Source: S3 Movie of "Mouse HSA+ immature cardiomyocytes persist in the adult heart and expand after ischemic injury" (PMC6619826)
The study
The authors use surface proteins, including HSA (CD24), to sort cell populations from mouse hearts at different ages, and compare the cardiomyocyte subsets by gene expression, in culture and after transplantation.

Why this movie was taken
HSA+ cardiomyocytes were sorted from newborn hearts, plated on fibronectin/gelatin-coated dishes and cultured for up to 1 week, to see how they behave outside the heart. One live cell is shown in a single panel. The green is not explained in the caption; it is probably GFP from ubiquitin-GFP mice, which marks the whole cell and not a particular structure. No treatment is stated. The printed clock is minute:second according to the caption, from 00:00 to 00:50, 51 frames, so about 1 s per frame. Scale bar 20 µm.

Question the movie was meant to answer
What does an isolated HSA+ cell from the newborn heart do in culture over this period, if anything?

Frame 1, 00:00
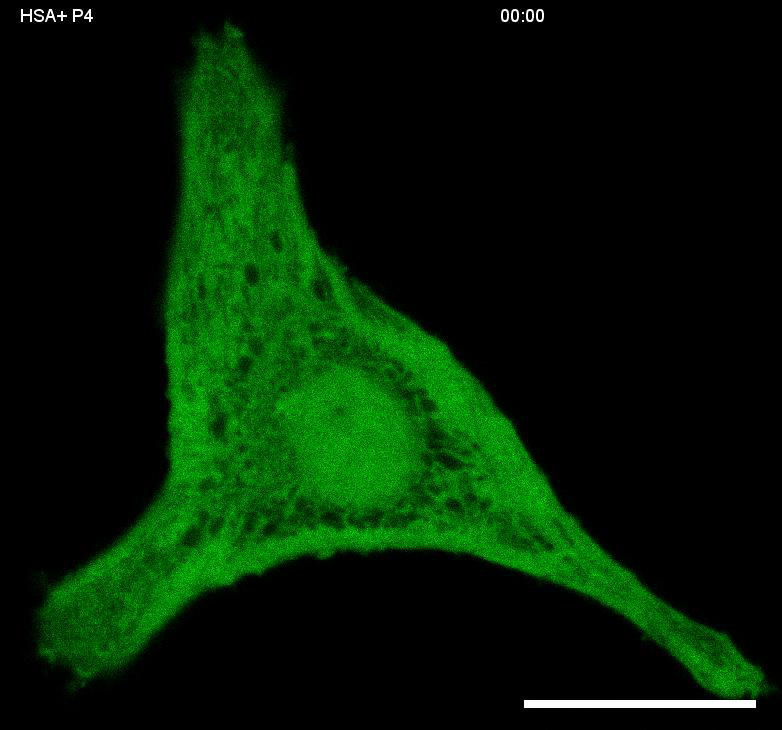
A single heart cell, sorted for surface HSA (CD24), has spread on fibronectin/gelatin and now pulls against it from three arms. Its edges curve inward between the arm tips, as expected when integrin adhesions hold the tips while the actomyosin cortex is under tension. The probable GFP is soluble, so it fills cytosol and nucleus and shows organelles mainly where it is excluded. One rounded interphase nucleus, about 11 µm across, holds a small dark spot that may be a nucleolus. Dark round and elongated bodies crowd around it, probably mitochondria with some vesicles or lipid droplets. Fine lengthwise streaks in the broad arm suggest aligned fibre bundles, but I see no clear sarcomere striping, and this label would not identify it.

In other work, newborn cardiomyocytes often beat spontaneously in culture: membrane depolarization admits calcium, the sarcoplasmic reticulum releases more, and myosin shortens the sarcomeres until calcium is pumped away. The movie tests whether this isolated cell does so without neighbours, or only shifts its edges and organelles slowly. The cell looks intact and well attached, without blebs or rounding, but one frame cannot tell whether it is resting or contracted. At about one frame per second, fast beats would be caught only at scattered phases.

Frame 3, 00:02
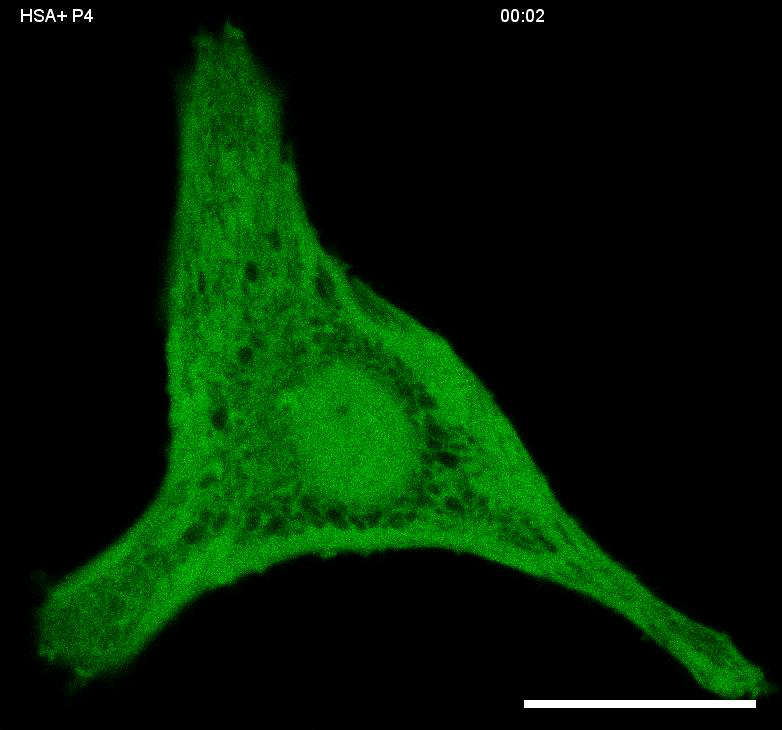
The cell's interior shifted a little toward the base of the broad arm, mostly in the first second, and then nearly held still. The nucleus moved by well under a micrometre, and the dark bodies on its side nearest the broad arm by up to about 1 µm. The free margin on the opposite side gave slightly too, while all three arm tips stayed put. Because organelles and nucleus moved broadly together, independent transport of single organelles along microtubules is a poor explanation, and crawling would normally take longer and move the tips.

A rapid change in internal tension between fixed adhesions fits better. Fibres in the broad arm may have shortened and drawn the cell body toward them, or the cell may have been contracted at the start and then relaxed; one small step cannot separate these. A slight change in focal plane could add to the apparent shift. Without a return and a repeat, this is not yet evidence of beating.

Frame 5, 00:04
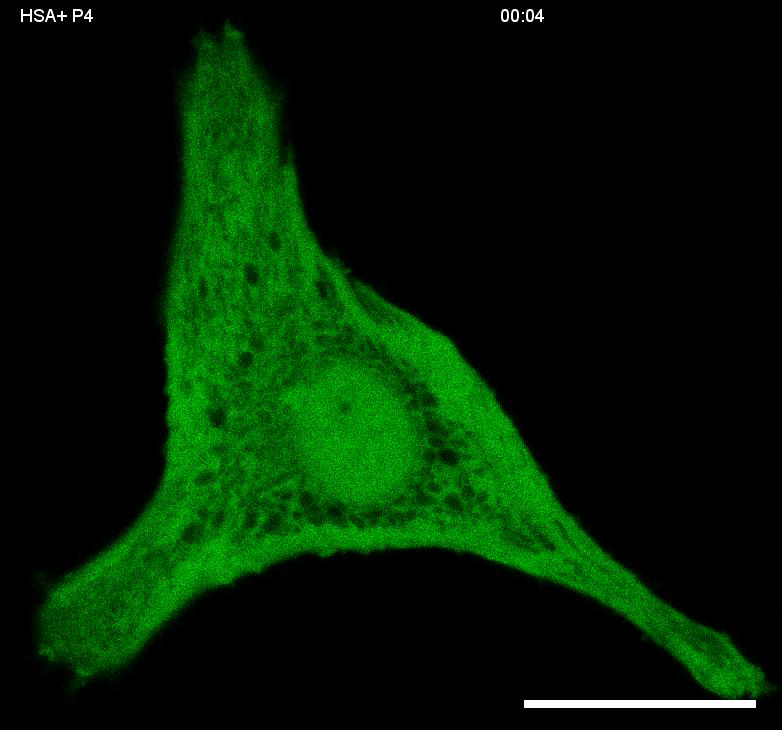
After about a second of near-stillness, the cell deforms again between 00:03 and 00:04, and this pattern looks more like a local contraction than a passive drift. Dark bodies at the base of the broad arm move a few tenths of a micrometre toward the nucleus, while the nucleolus-like spot shifts slightly the other way. The cell body bulges outward on both flanks as the broad arm narrows a little. Shortening along one axis with widening across it is what a nearly constant-volume cytoplasm should do, and the narrowed arm may be stretched in series. All three tips still hold.

The bodies are partly retracing their first shift, so the earlier step was perhaps relaxation from a contracted start, with a new, weaker or only partly sampled contraction now. Organelles beside the nucleus also look sharper, so a small focal change may contribute. A quiet pause followed by a quick, partial reversal is compatible with beating, but repeats are needed, and calcium is not reported here.

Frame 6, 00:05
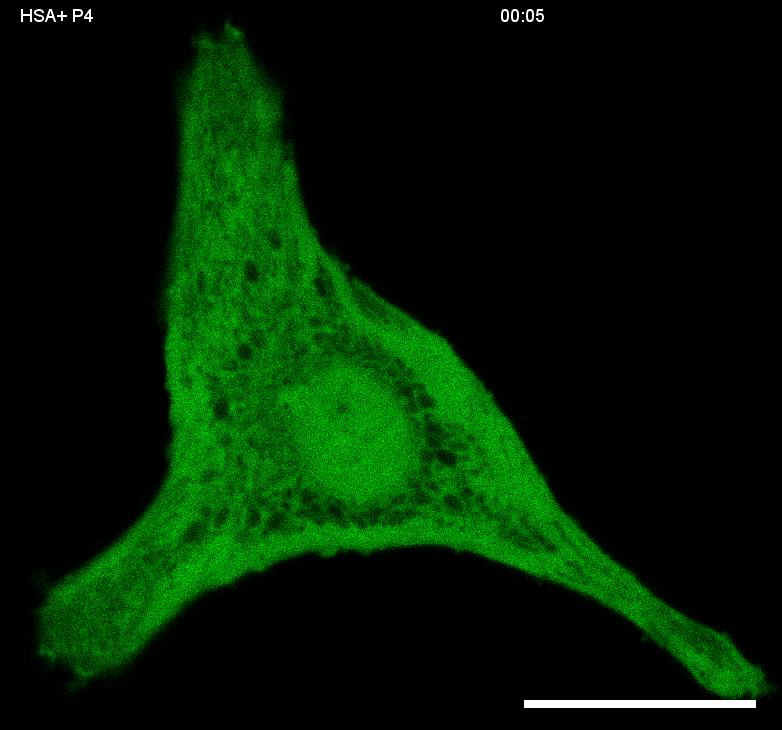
The cell releases the squeeze of the previous second in and near the broad arm, but its outer side is at once pulled past rest toward that arm. The body farther along the arm moves back by about 0.25 µm and both bulging flanks draw in, as expected when myosin lets go and the narrowed arm recoils. Beside the nucleus the dark bodies do not stop at rest: the large body near the outer flank moves about 0.7 µm and ends 0.8 µm closer to the arm than it sat at 00:02 to 00:03, while its neighbour ends about 0.25 µm past its place. The nucleolus-like spot barely moves and all three tips hold. Such graded motion between fixed adhesions argues against stage drift.

Simple elastic recoil should end near the resting position, so part of the cell is probably still contracting, with fibres in or near the broad arm now pulling the outer cytoplasm. This may be a later phase of the same beat or a second one. Neither sarcomere length nor calcium is visible, and one-second sampling gives neither the true duration nor the rhythm.

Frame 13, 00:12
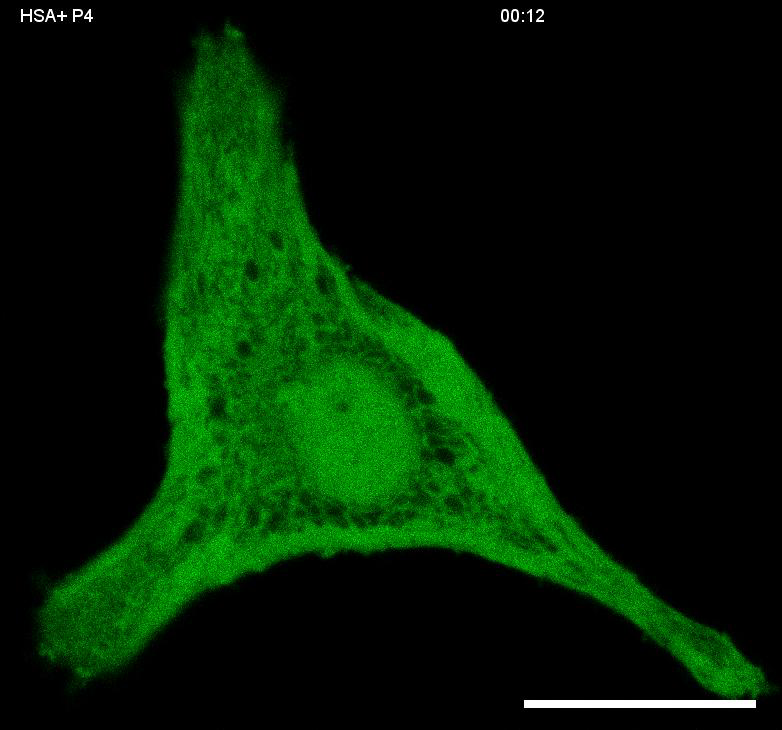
The cell repeats the brief pull toward its broad arm, which strengthens the case for spontaneous beating. Between 00:05 and 00:06 the large dark body beside the nucleus returns about 0.75 µm away from that arm, and from 00:06 to 00:10 the whole cell is at rest. At 00:11 only its lowest part moves: bodies at the base of the thick lower arm and below the nucleus shift 0.2 to 0.3 µm toward the broad arm and the lower margin draws in slightly. At 00:12 the movement involves the outer side, where the large body jumps about 0.7 µm, a neighbouring body nearly 0.5 µm and the nucleolus-like spot 0.3 µm, while all three tips hold.

The long quiet position is more naturally rest, so the shifts at 00:05 and 00:12 are probably contraction, and they displace the cytoplasm in much the same pattern. Fibres in or near the broad arm probably shorten, and the stretched cell body recoils once myosin releases. That recoil to a repeated position argues against crawling or organelle transport. The longer shift near the start fits this scheme less neatly. Two matching jumps do not give a rate, because beats could fall between frames, and neither calcium nor sarcomeres are reported.

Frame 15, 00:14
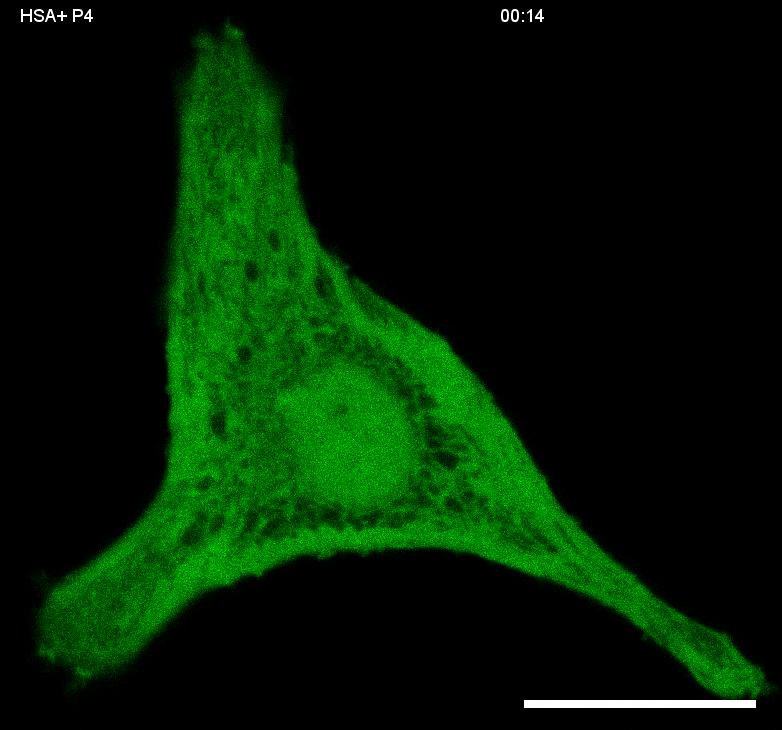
The cell lets go of the pull toward its broad arm, then the cell body is drawn past its resting place. By 00:13 the large dark body beside the nucleus has returned about 0.7 µm and its neighbour nearly 0.5 µm, roughly where they sat during the quiet period, which fits relaxation. By 00:14 the large body has moved another 0.7 µm away from the broad arm, while its neighbour barely moves, so the cytoplasm between them has lengthened.

Free elastic overshoot is unlikely in such a viscous, anchored cell. More probably a new contraction is under way in which fibres beyond the nucleus pull harder, stretching the base of the broad arm. This could also explain the displaced start at 00:00. Sequential scanning may exaggerate the local difference if the cell moved mid-frame. All three tips hold, so crawling remains unlikely, but the opposite pull shows that my single-direction scheme was too simple.

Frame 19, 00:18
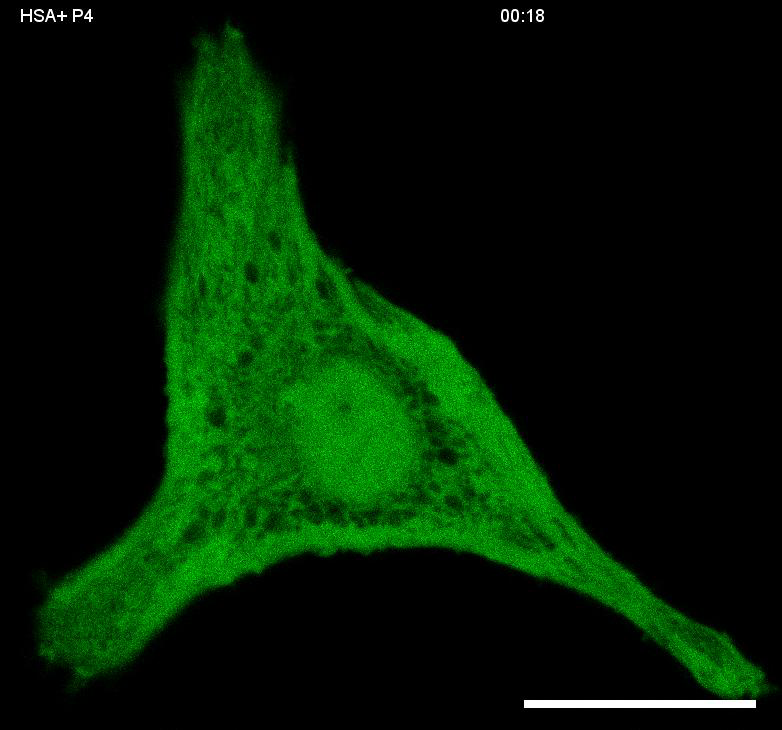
The cell relaxes, rests for two to three seconds and then contracts again, repeating the deformation seen at 00:04. By 00:15 the large body beside the nucleus has recovered its displacement of nearly 0.6 µm, and it stays at rest through 00:17, as expected once myosin releases and the stretched cytoskeleton recoils.

At 00:18 the neighbouring body moves about 0.4 µm away from the broad arm while the large body hardly moves along that axis, so the cytoplasm between them shortens. The nucleolus-like spot shifts about 0.2 µm toward the arm and as much away from the outer flank. Both flanks bulge, the outer one by about 0.25 µm and the opposite one by about 0.6 µm near the arm's base, and the broad arm narrows by about 0.5 µm between tips that hold. Fibres around its base are probably shortening and stretching the rest of the arm in series.

Small bodies also sharpen below the nucleus, so thickening or a focal change may accompany the pull. The displacements match those at 00:04 almost point for point, as repeated beats of one contractile apparatus should and random drift should not. The other patterns may be different phases of one beat, sampled too sparsely for a rate.

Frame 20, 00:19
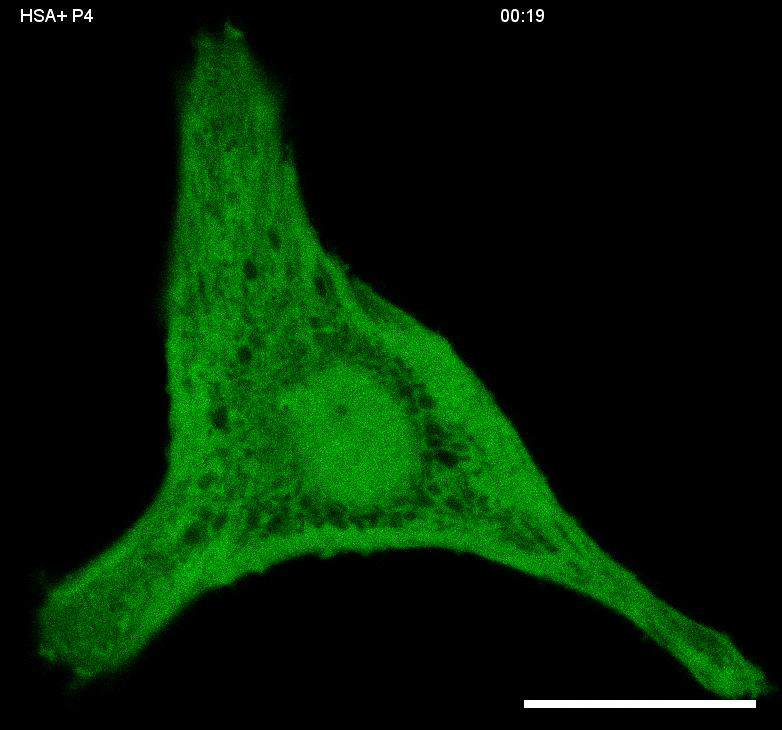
The cell relaxes from the contraction at 00:18, which is what a brief beat should do once calcium is cleared and myosin releases. The cytoplasm at the base of the broad arm lengthens again: the large body's neighbour returns about 0.35 µm toward the arm, while the nucleolus-like spot and bodies on the nucleus's far side move about 0.25 µm away from it. The opposite flank draws in by about half a micrometre near the arm's base, the outer flank by about 0.25 µm, and all three tips hold. Organelles moving in opposite directions from one region cannot be stage drift.

After the similar deformation at 00:04, the large body was carried about 0.7 µm toward the broad arm, well past rest; here it shifts only about 0.15 µm and settles. Probably the frames catch different phases of recovery, or that earlier pair contained a further pull that this one lacks. Small bodies blur again below the nucleus, so thickness or focus may also be recovering.

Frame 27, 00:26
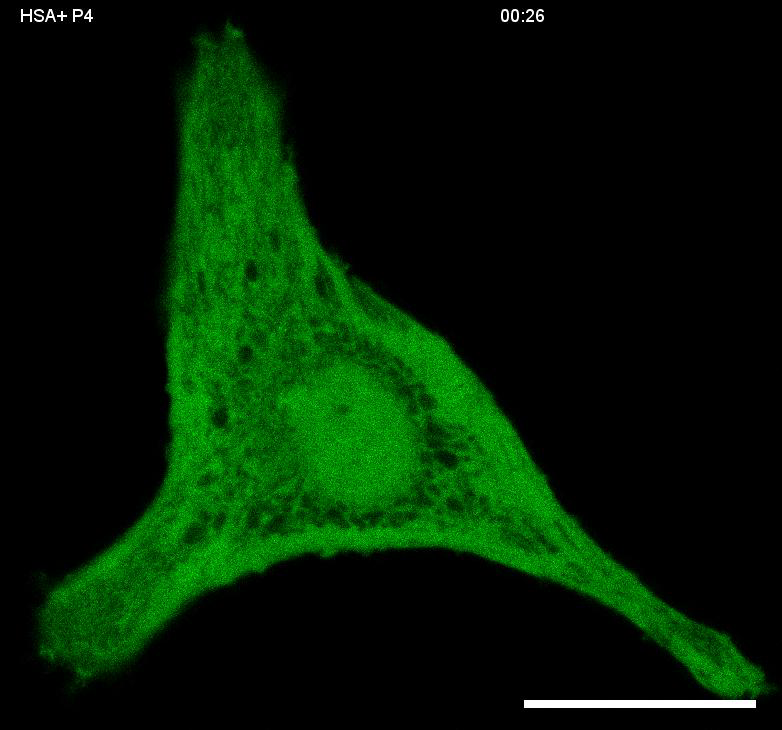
The cell rests between contractions for the whole of this interval. From 00:19 to 00:26 the nucleus and the dark bodies around it stay within about 0.1 µm, while the flanks and all three arm tips hold. Relaxation was therefore essentially complete by 00:19, not still under way. Slow transport or crawling should have continued through such a pause, so the stillness favours brief contractions separated by rest. Resting tone probably persists, since the edges stay curved inward.

Small bodies between the nucleus and the broad arm's base keep the same positions and much the same contrast at 00:26 as in the preceding seconds, so this frame gives no sign of a contraction starting. Seven quiet seconds after several closely spaced events suggest irregular beating. A short beat could still fall in the gap between frames, or pass while only the fixed arm tips were being imaged, so a faster regular rhythm is not excluded.

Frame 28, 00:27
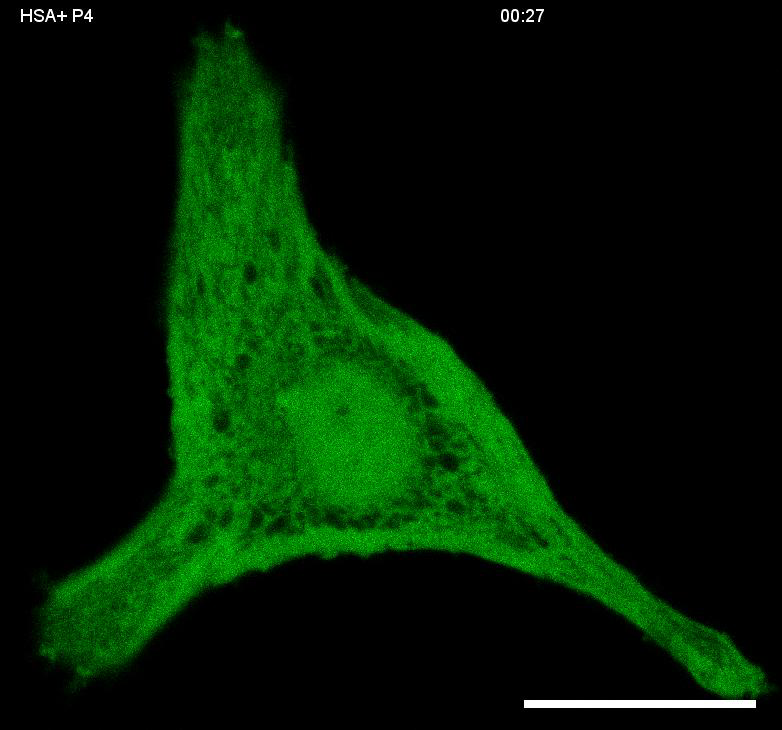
The cell breaks its rest with another rapid, local deformation, without any detectable build-up in the frame before. At the base of the broad arm, the large body's neighbour moves about 0.7 µm away from that arm, but the large body moves only about 0.4 µm and the nucleolus-like spot scarcely moves. The cytoplasm between the two bodies therefore shortens while that closer to the arm stretches, which a uniform shift of the stage cannot produce.

Unlike at 00:18, the outer flank draws inward, by nearly 0.6 µm near the bend into the thick lower arm. Dark bodies at the base of that arm and at the base of the thin arm on the other side both move toward the middle of the cell, by about 0.4 to 0.6 µm, and the lower margin bulges slightly. Fibres running through the lower cell are probably shortening between the two arms while adhesions hold all three tips close to their places. The same motion could be early recoil if the peak fell between frames, so the next frames must show whether the bodies return.

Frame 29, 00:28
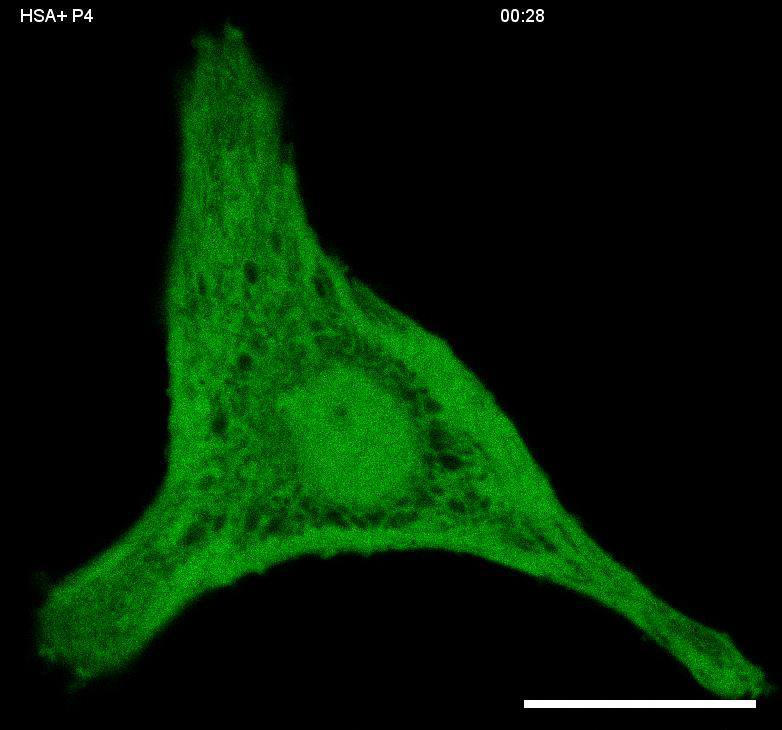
The cell releases the inward pull on its outer flank, but the base of the broad arm has not recovered, so relaxation is probably incomplete or uneven. Near the bend into the thick lower arm, the margin springs back outward by about half a micrometre. Dark bodies just inside it move roughly 0.5 µm toward that arm, while bodies on the nucleus's far side shift only about 0.2 µm, away from the broad arm, which rules out a simple stage drift.

The large body also moves about 0.3 µm away from the broad arm. Its neighbour stays where the last step left it, about 0.6 µm from rest, so the cytoplasm between them lengthens again. The opposite flank draws in near the arm's base and the arm narrows a little. Fibres near the lower flank have probably let go, leaving tension that still draws the arm's base and the cytoplasm beside the nucleus away from the arm's tip; alternatively, fibres in the lower arms are now pulling these bodies. The displacements closely resemble those at 00:00, so the movie probably opened during a similar phase. All three tips hold, still favouring a beat over crawling.

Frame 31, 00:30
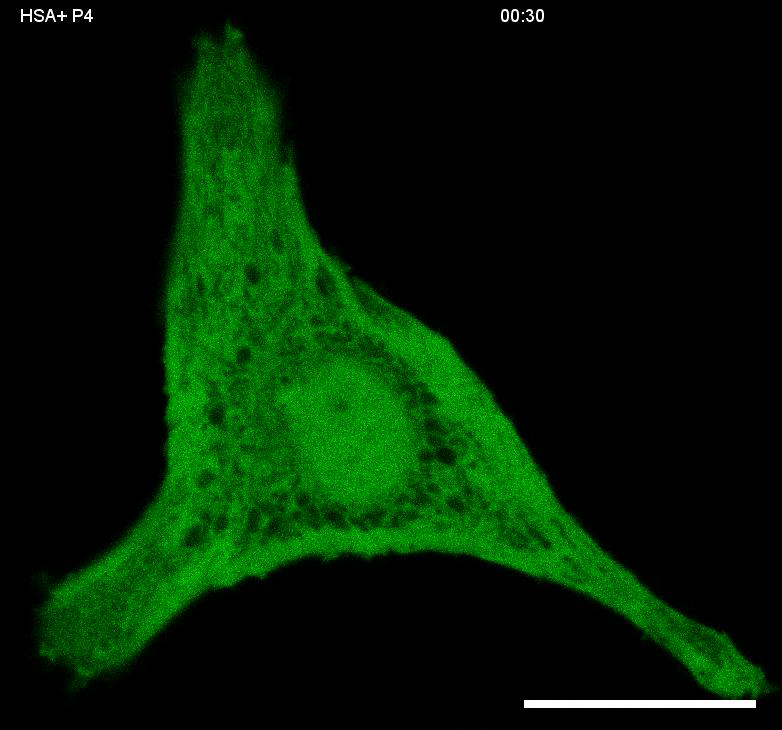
The cell finishes relaxing by 00:29, then at 00:30 begins what looks like another contraction, so this time there is little visible rest between events. In the first second, the large body and its neighbour move about 0.5 µm toward the broad arm and dark bodies on the nucleus's far side about 0.3 µm. That supports the earlier reading that recovery was incomplete at 00:28.

By 00:30 the nucleolus-like spot has moved another 0.4 µm toward that arm, while a dark body farther into the arm's base moves about 0.2 µm the other way. The cytoplasm between them shortens, the flanks and lower margin bulge by about 0.3 µm, the broad arm narrows and all three tips hold. The upper part resembles 00:04 and 00:18, so fibres around the arm's base are probably shortening again. The lower margin behaves differently, since it drew in slightly on those occasions and now bulges, so fibres in the lower cell may be shortening too. A late phase of the previous beat is less likely, because the cell was back at rest at 00:29.

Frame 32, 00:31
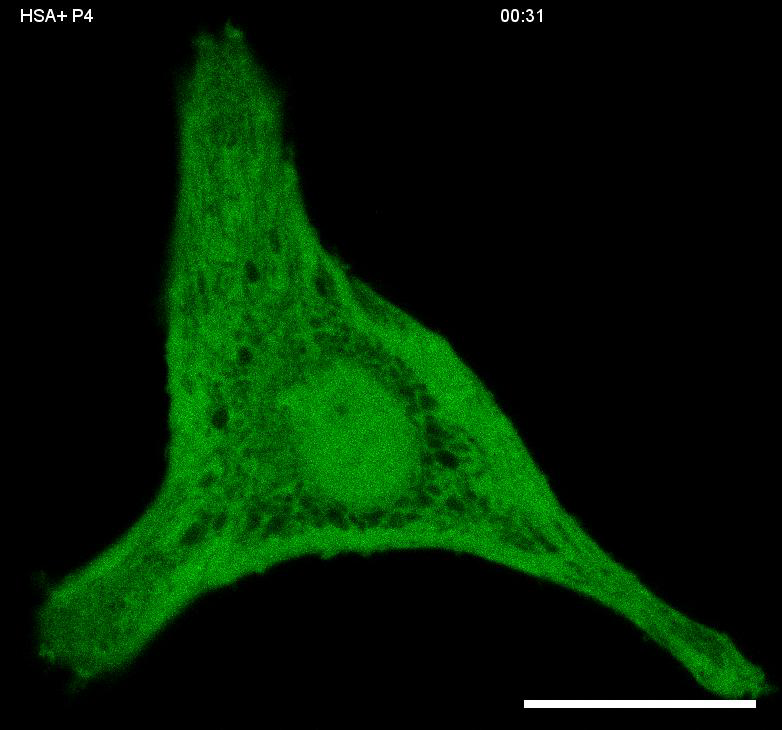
The cell lets go of the contraction seen at 00:30, which supports reading that frame as a new brief beat rather than the tail of the last one. The nucleolus-like spot and bodies on the nucleus's far side move back about 0.3 to 0.35 µm away from the broad arm, while the large body's neighbour, nearer the arm, scarcely moves. The cytoplasm between them therefore lengthens, both flanks and the lower margin draw in by a few tenths of a micrometre, and all three tips hold.

This matches the release at 00:19: probably myosin detaches as calcium falls, and the stretched arm and cortex recoil. The large body moves about 0.3 µm inward and away from the arm, which puts it and every other body I can follow within about 0.1 µm of the resting position. Relaxation is therefore complete in about a second, and it leaves no lasting shift behind.

